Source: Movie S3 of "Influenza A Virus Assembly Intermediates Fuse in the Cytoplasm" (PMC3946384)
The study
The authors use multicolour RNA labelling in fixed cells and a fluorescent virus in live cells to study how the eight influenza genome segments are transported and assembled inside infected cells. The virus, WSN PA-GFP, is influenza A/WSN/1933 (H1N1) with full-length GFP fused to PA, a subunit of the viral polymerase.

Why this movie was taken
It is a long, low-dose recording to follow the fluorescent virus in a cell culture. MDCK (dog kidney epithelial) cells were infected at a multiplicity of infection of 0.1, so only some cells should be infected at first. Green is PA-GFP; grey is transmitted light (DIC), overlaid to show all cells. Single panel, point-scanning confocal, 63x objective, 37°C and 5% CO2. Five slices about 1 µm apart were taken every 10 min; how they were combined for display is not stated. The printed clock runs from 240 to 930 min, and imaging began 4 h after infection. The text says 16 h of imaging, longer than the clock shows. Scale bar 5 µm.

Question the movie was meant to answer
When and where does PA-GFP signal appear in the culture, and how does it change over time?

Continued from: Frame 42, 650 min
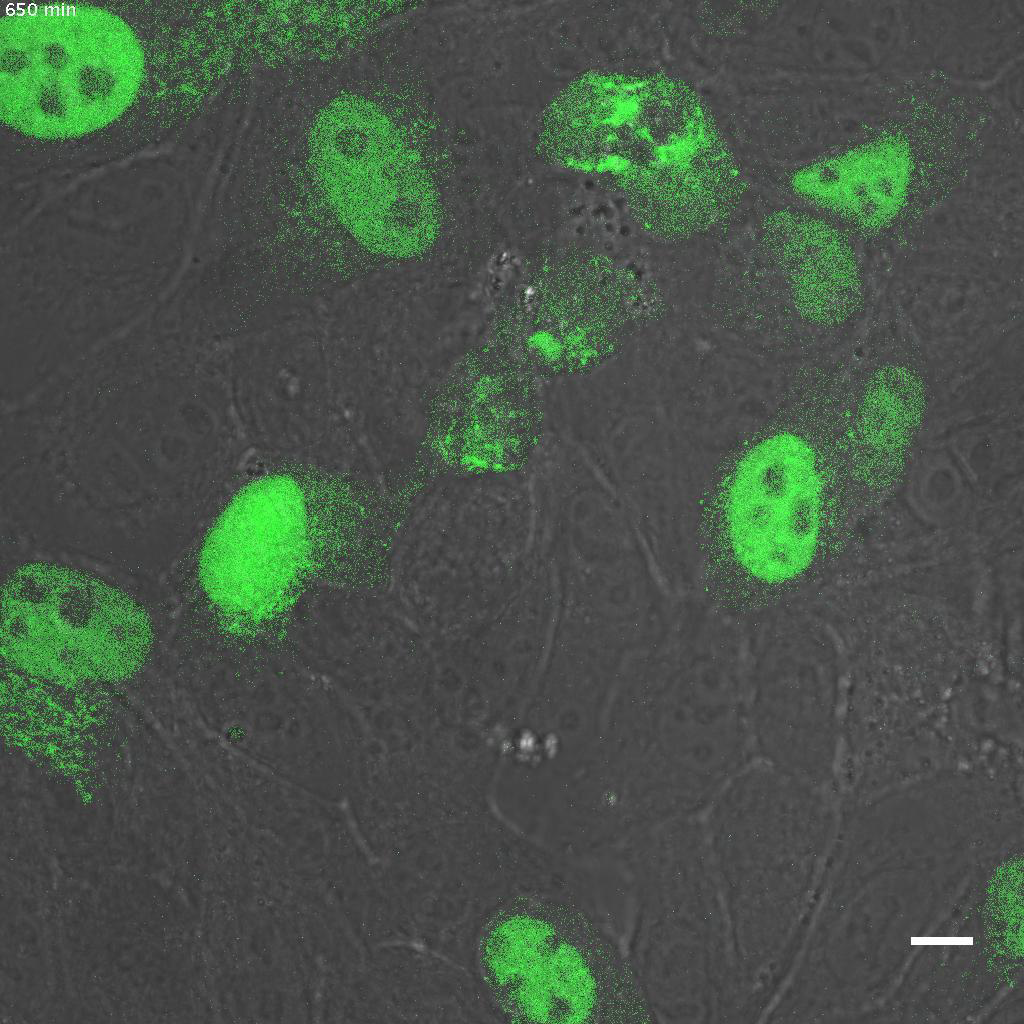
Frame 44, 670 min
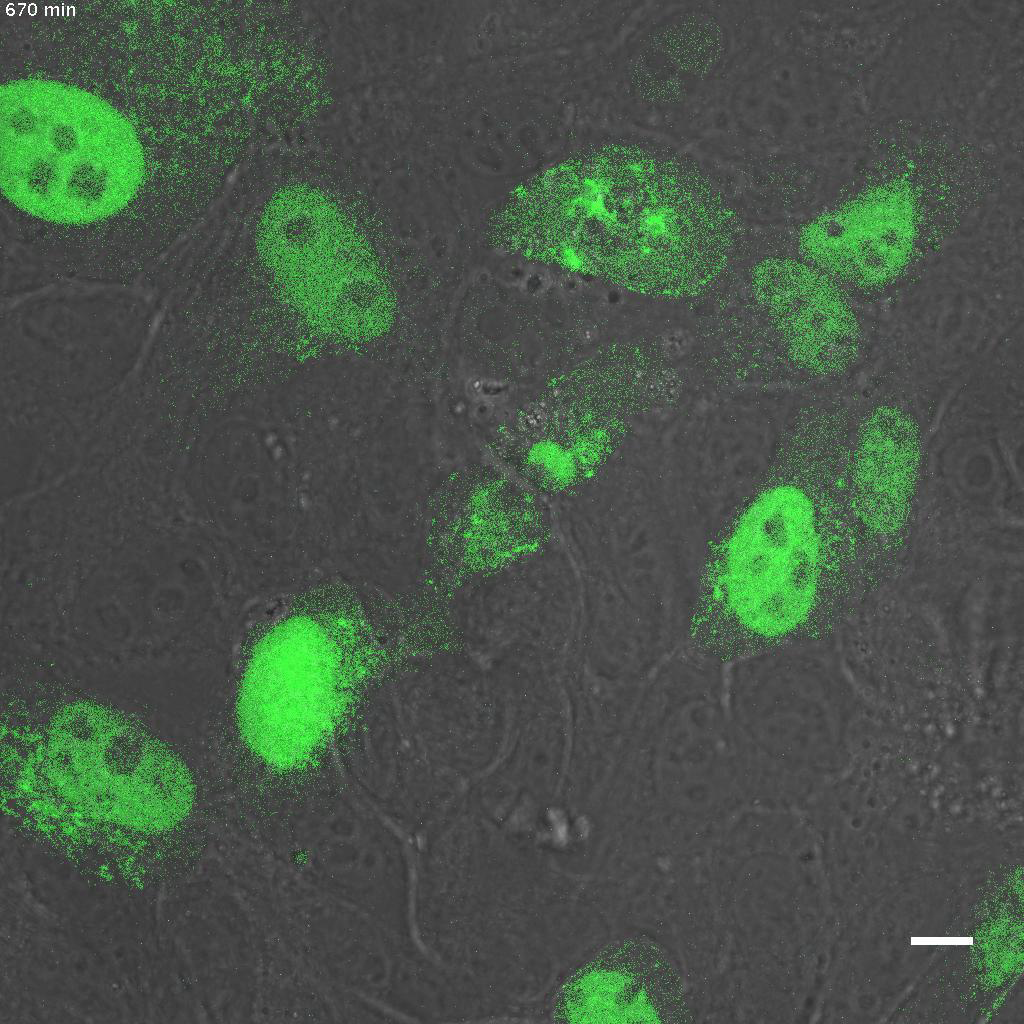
More infected cells are now exporting polymerase to the cytoplasm without emptying their nuclei. The right-hand cell with prominent nucleolar voids has been gaining grainy signal around its bright nucleus since about 630 min, and by 670 it has distinct puncta on both sides, probably vRNPs on Rab11 membranes. Its nucleus keeps its brightness meanwhile. The intense cell regains side puncta while its lower-pole signal fades, so the earlier loss was probably reorganization or a focus change, not depletion.

The upper exporting cell broadens to about 20 µm as the cleft between its lobes closes, and its dense strands loosen into puncta throughout, leaving a few bright patches. That reversal argues against progressive collapse. The cell either had only been bent or failed to divide; no nuclei are resolved to decide.

The presumed daughters stay adjacent, with a sharp border between them in DIC. One gathers PA-GFP into a compact body of 3-4 µm near their junction; this is probably a membrane-associated vRNP cluster, though a small nucleus resuming import or an aggregate is possible.

The left-edge cell's puncta now wrap its nucleus, partly revealed as it moves inward. A faint nucleus at the top also migrates in, so it is not evidence of new infection.

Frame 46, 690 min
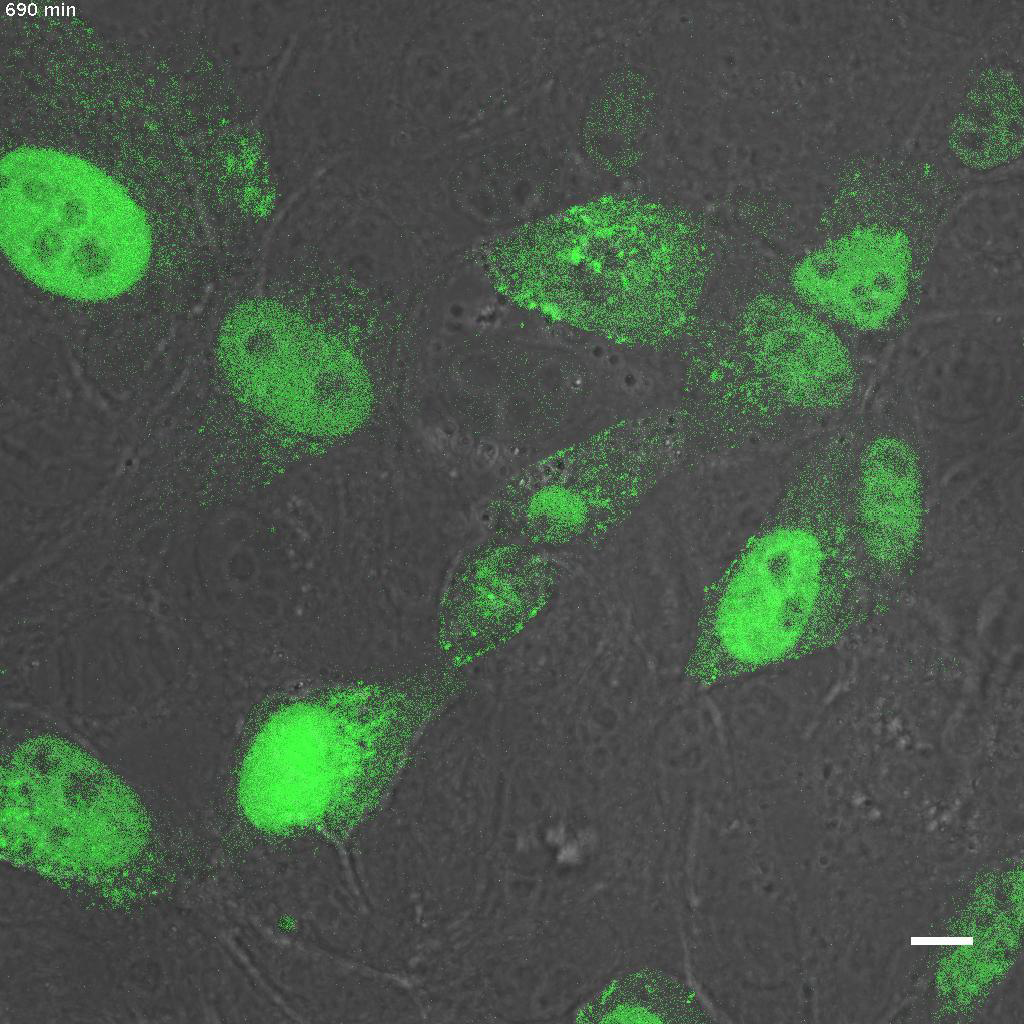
Polymerase export is starting in more cells, while one presumed daughter may be rebuilding a nucleus. The weaker cell below the triangular nucleus on the upper right had only sparse cytoplasmic PA-GFP at 670 min; from 680 it has plain puncta on one side, while its nucleus brightens slightly. Export is therefore probably beginning before nuclear supply falls, although focus may add to both. The oval cell at left centre now has puncta on both sides of its nucleus.

The compact body in the upper daughter dims, broadens to about 5 µm and becomes smoother and rounder. That shifts my preference from a vRNP cluster toward a small nucleus resuming import, though a loosening aggregate remains possible. Its sister still has puncta inside and along its edge, without a bright nucleus.

In the intense cell, the side puncta spread into a broad, grainy network. The upper exporter's patches keep breaking into puncta, while the upper-left cell gathers puncta about 10 µm from its nucleus, probably by membrane transport or a focus change. Another labelled nucleus migrates in.

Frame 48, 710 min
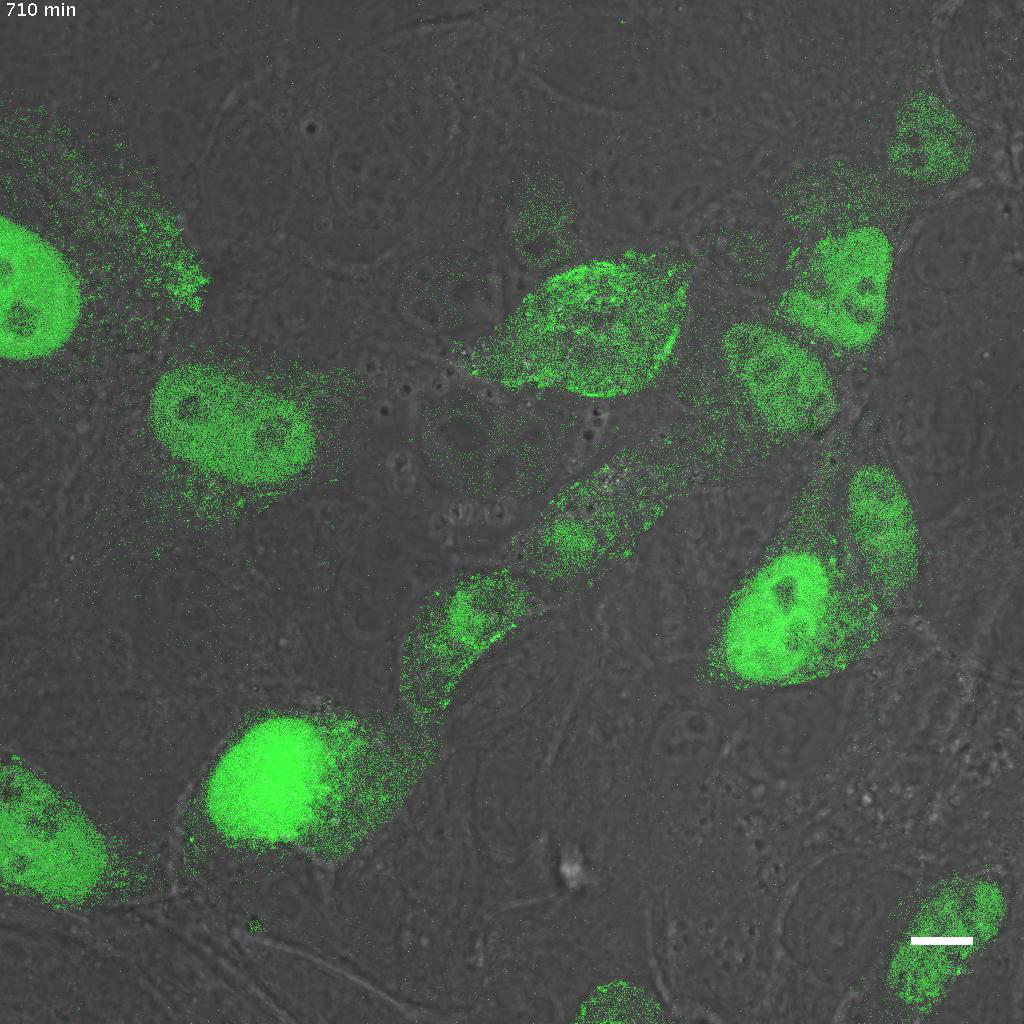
The longest-exporting infected cell now carries polymerase out to its edges. In the upper exporter, the central PA-GFP patches break up through 700 min, and by 710 puncta and thin lines trace its upper and right margins. This fits vRNPs reaching the plasma membrane for packaging, although membrane curving through the slices or cell squeezing could produce a similar rim. The upper-left cell's distant cluster stays at its margin as the cell moves several micrometres, so a passing focus change is a poor explanation for it.

The lower presumed daughter develops a smoother central patch by 710, as its sister did earlier, with puncta along one margin. Both may be rebuilding nuclei, but their outlines remain too vague to confirm it.

Puncta fade beside the weaker upper-right cell and in the intense cell, through dispersal or a focus shift, so neither shows lost export. Very faint nuclei beside the exporter could be new infections, but they have scarcely brightened.

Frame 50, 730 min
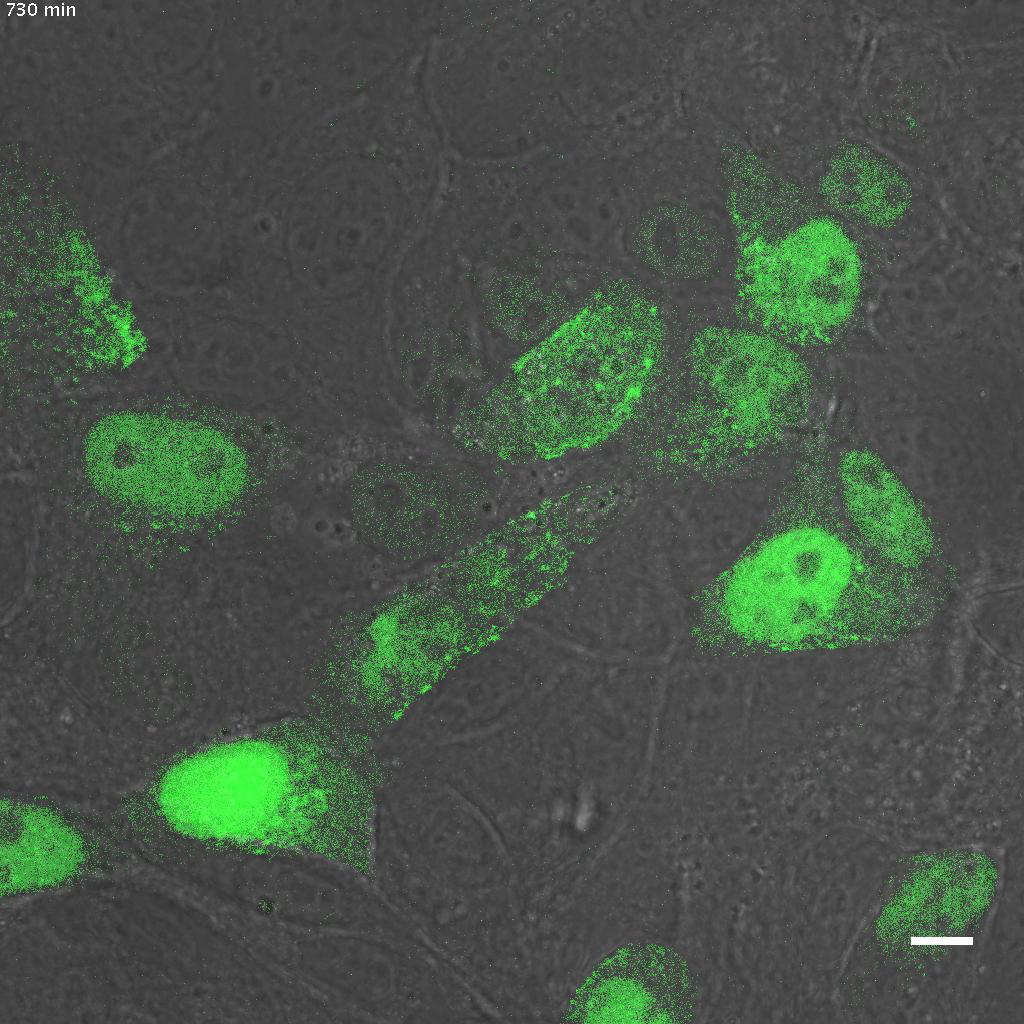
More infected cells are entering export, and new ones are probably starting to make polymerase. The cell with the triangular nucleus, mostly nuclear at 710 min, has plain puncta along one side and its lower edge by 730. Its weaker neighbour regains dense one-sided puncta, so the earlier fade was not lost export.

In the upper exporter, marginal puncta persist as the cell shifts and reshapes. That strengthens delivery to the cell periphery, though budding cannot be resolved. The upper-left cell likewise keeps its edge cluster.

Two faint nuclei beside the exporter, one on its upper right and one between it and the daughters, each roughly double their weak signal and show nucleolar voids, as expected for early PA import. Second-round infection is plausible, but late first-round expression or better focus remains possible.

The upper presumed daughter loses its smooth central body by 720, leaving scattered puncta; this weakens my re-formed-nucleus reading and favours a loosening vRNP cluster or a focus change. Its sister keeps an irregular patch, and the junction between the two is becoming hard to see.

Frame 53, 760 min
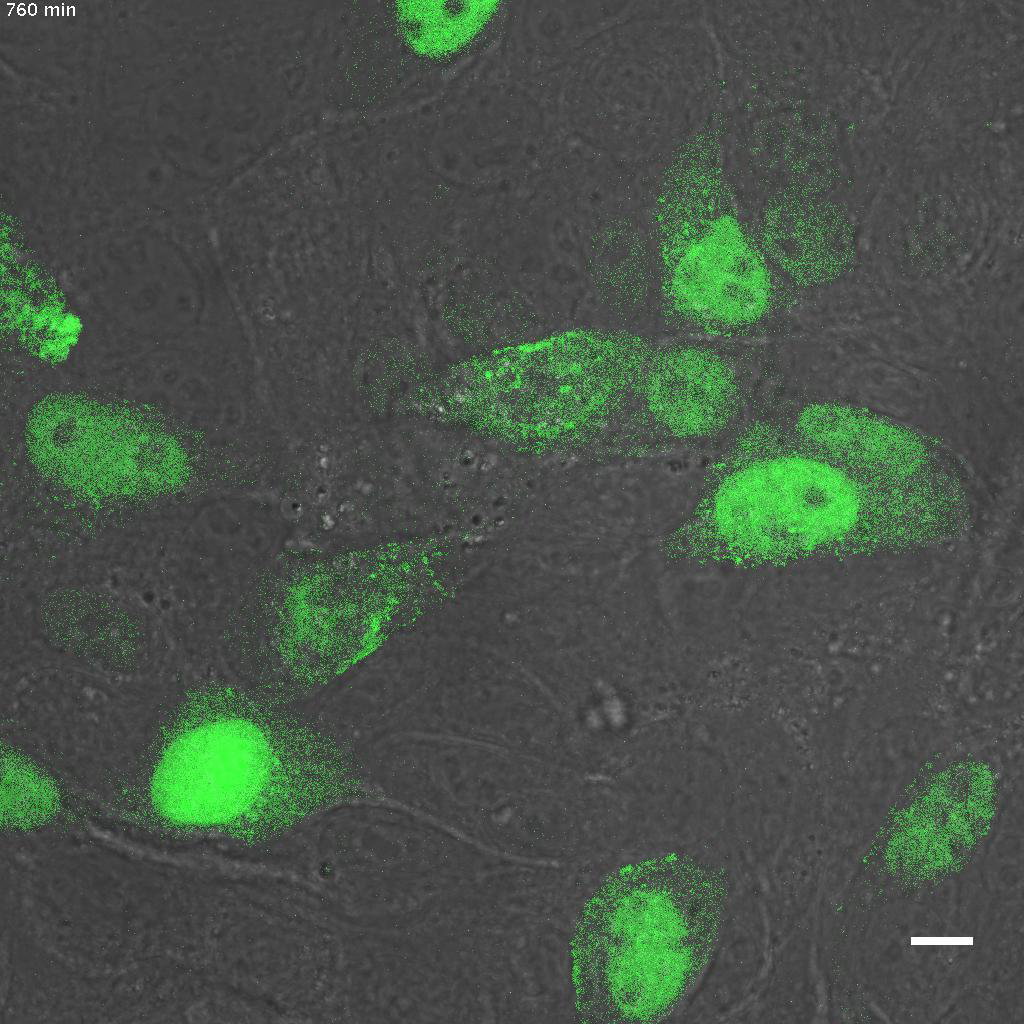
Advanced infections keep polymerase gathered at the cell periphery while one dark nucleus may be starting import. The upper-left cell's distant cluster tightens into a dense tip by 760 min, as expected if vRNP-carrying membranes keep collecting there. A cell moving in from below has PA-GFP puncta tracing its edge around a still bright nucleus. The upper exporter keeps a rim along one margin but loses its right-hand one, so its peripheral pool probably shifts as the cell reshapes.

The nucleus on the exporter's upper right stays weak and nearly level, and the one beside the daughters fades, so early import in either is unsupported. Other weak nuclei and the puncta beside the weaker upper-right cell dim too; a focus shift fits better than export loss. Against that trend, a nucleus just above the lower-left intense cell becomes detectable at 750 min and clearer by 760; one small rise is suggestive only.

The two presumed daughters, a continuous profile about 27 µm long at 730, shorten to one tapered body of about 17 µm as the upper part fades. That weakens completed cytokinesis: the lobes may have rejoined or belonged to one reshaping cell, unless one daughter moved out of focus.

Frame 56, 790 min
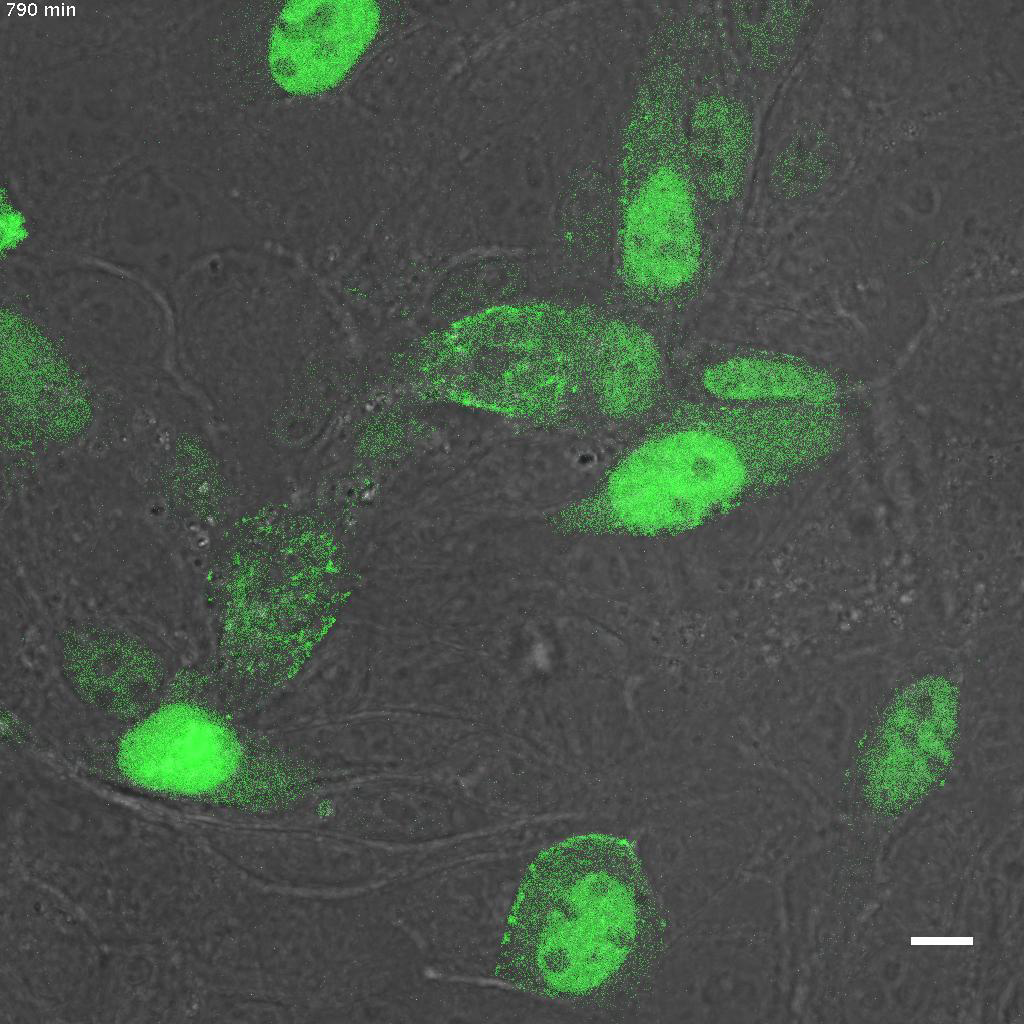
More MDCK cells are probably beginning polymerase import, while advanced infections carry PA-GFP along their margins. The faint nucleus near the lower-left intense cell gains at every step, about threefold from 760 to 790 min, and shows nucleolar voids. The intense nucleus beside it does not brighten, so a shared focus change explains little of this. Of two weak nuclei beside the triangular-nucleus cell, the fainter becomes clearer and the other only recovers from its dip. Second-round infection is plausible by now, though late first-round expression could contribute.

In the lowermost cell, edge puncta join into a longer, thinner rim around one side and the top while the nucleus stays bright. The upper exporter again has rims on opposite margins. Both fit vRNP delivery to the periphery while nuclear polymerase remains, but membrane orientation could enhance the lines.

The presumed daughter broadens into an oval with puncta throughout and loses its central patch, weakening nuclear rebuilding further. Faint patches above it, clearest at 790, could be other nuclei or the missing sister. The triangular nucleus becomes oval, probably through crowding or migration.

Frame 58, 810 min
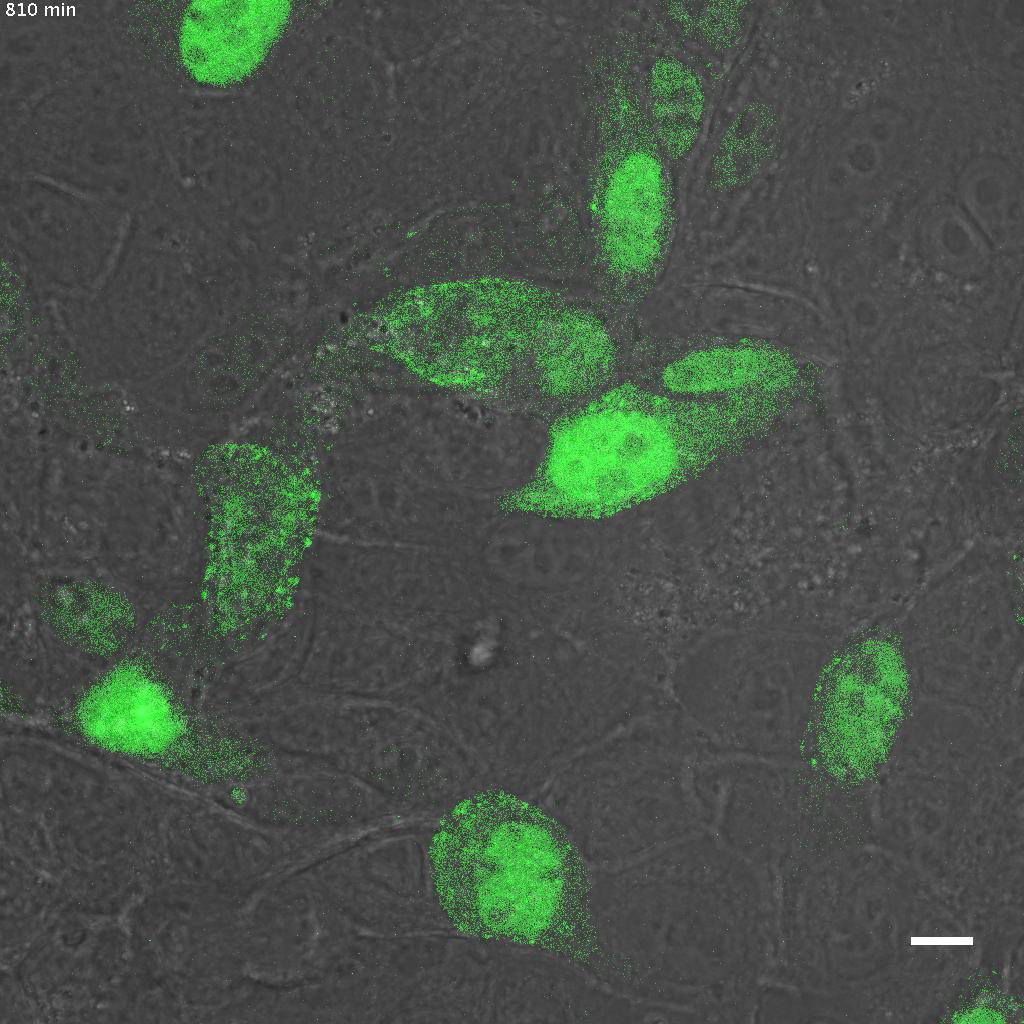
Polymerase in the presumed daughter is now gathering at the cell edge, as in the older exporters. Its PA-GFP puncta, spread throughout at 790 min, line both long margins by 810, leaving finer signal inside. This fits vRNP-carrying membranes reaching the periphery and gives no sign of a rebuilt nucleus. The faint patches above it have mostly faded, so the missing sister remains unfound.

The lowermost cell's thin rim breaks up from 800 into a broad band of puncta around a still bright nucleus. Its nucleolar voids blur too, so rounding or a different focal level is likelier than vRNPs retreating. The upper exporter keeps its marginal signal, while the bright void-bearing cell beside it gains PA-GFP around its nucleus and in its tapered end, probably through export.

The newly labelled lower-left nucleus brightens by another quarter or so, supporting continued import, although its profile also shrinks, which would concentrate the signal. The two weak nuclei at upper right stay distinct; the fainter one gains modestly, adding some support for early import. Labelled cells and neighbouring debris shift several micrometres the same way, so sheet flow or stage drift contributes, and the new lower-right signal simply enters view.

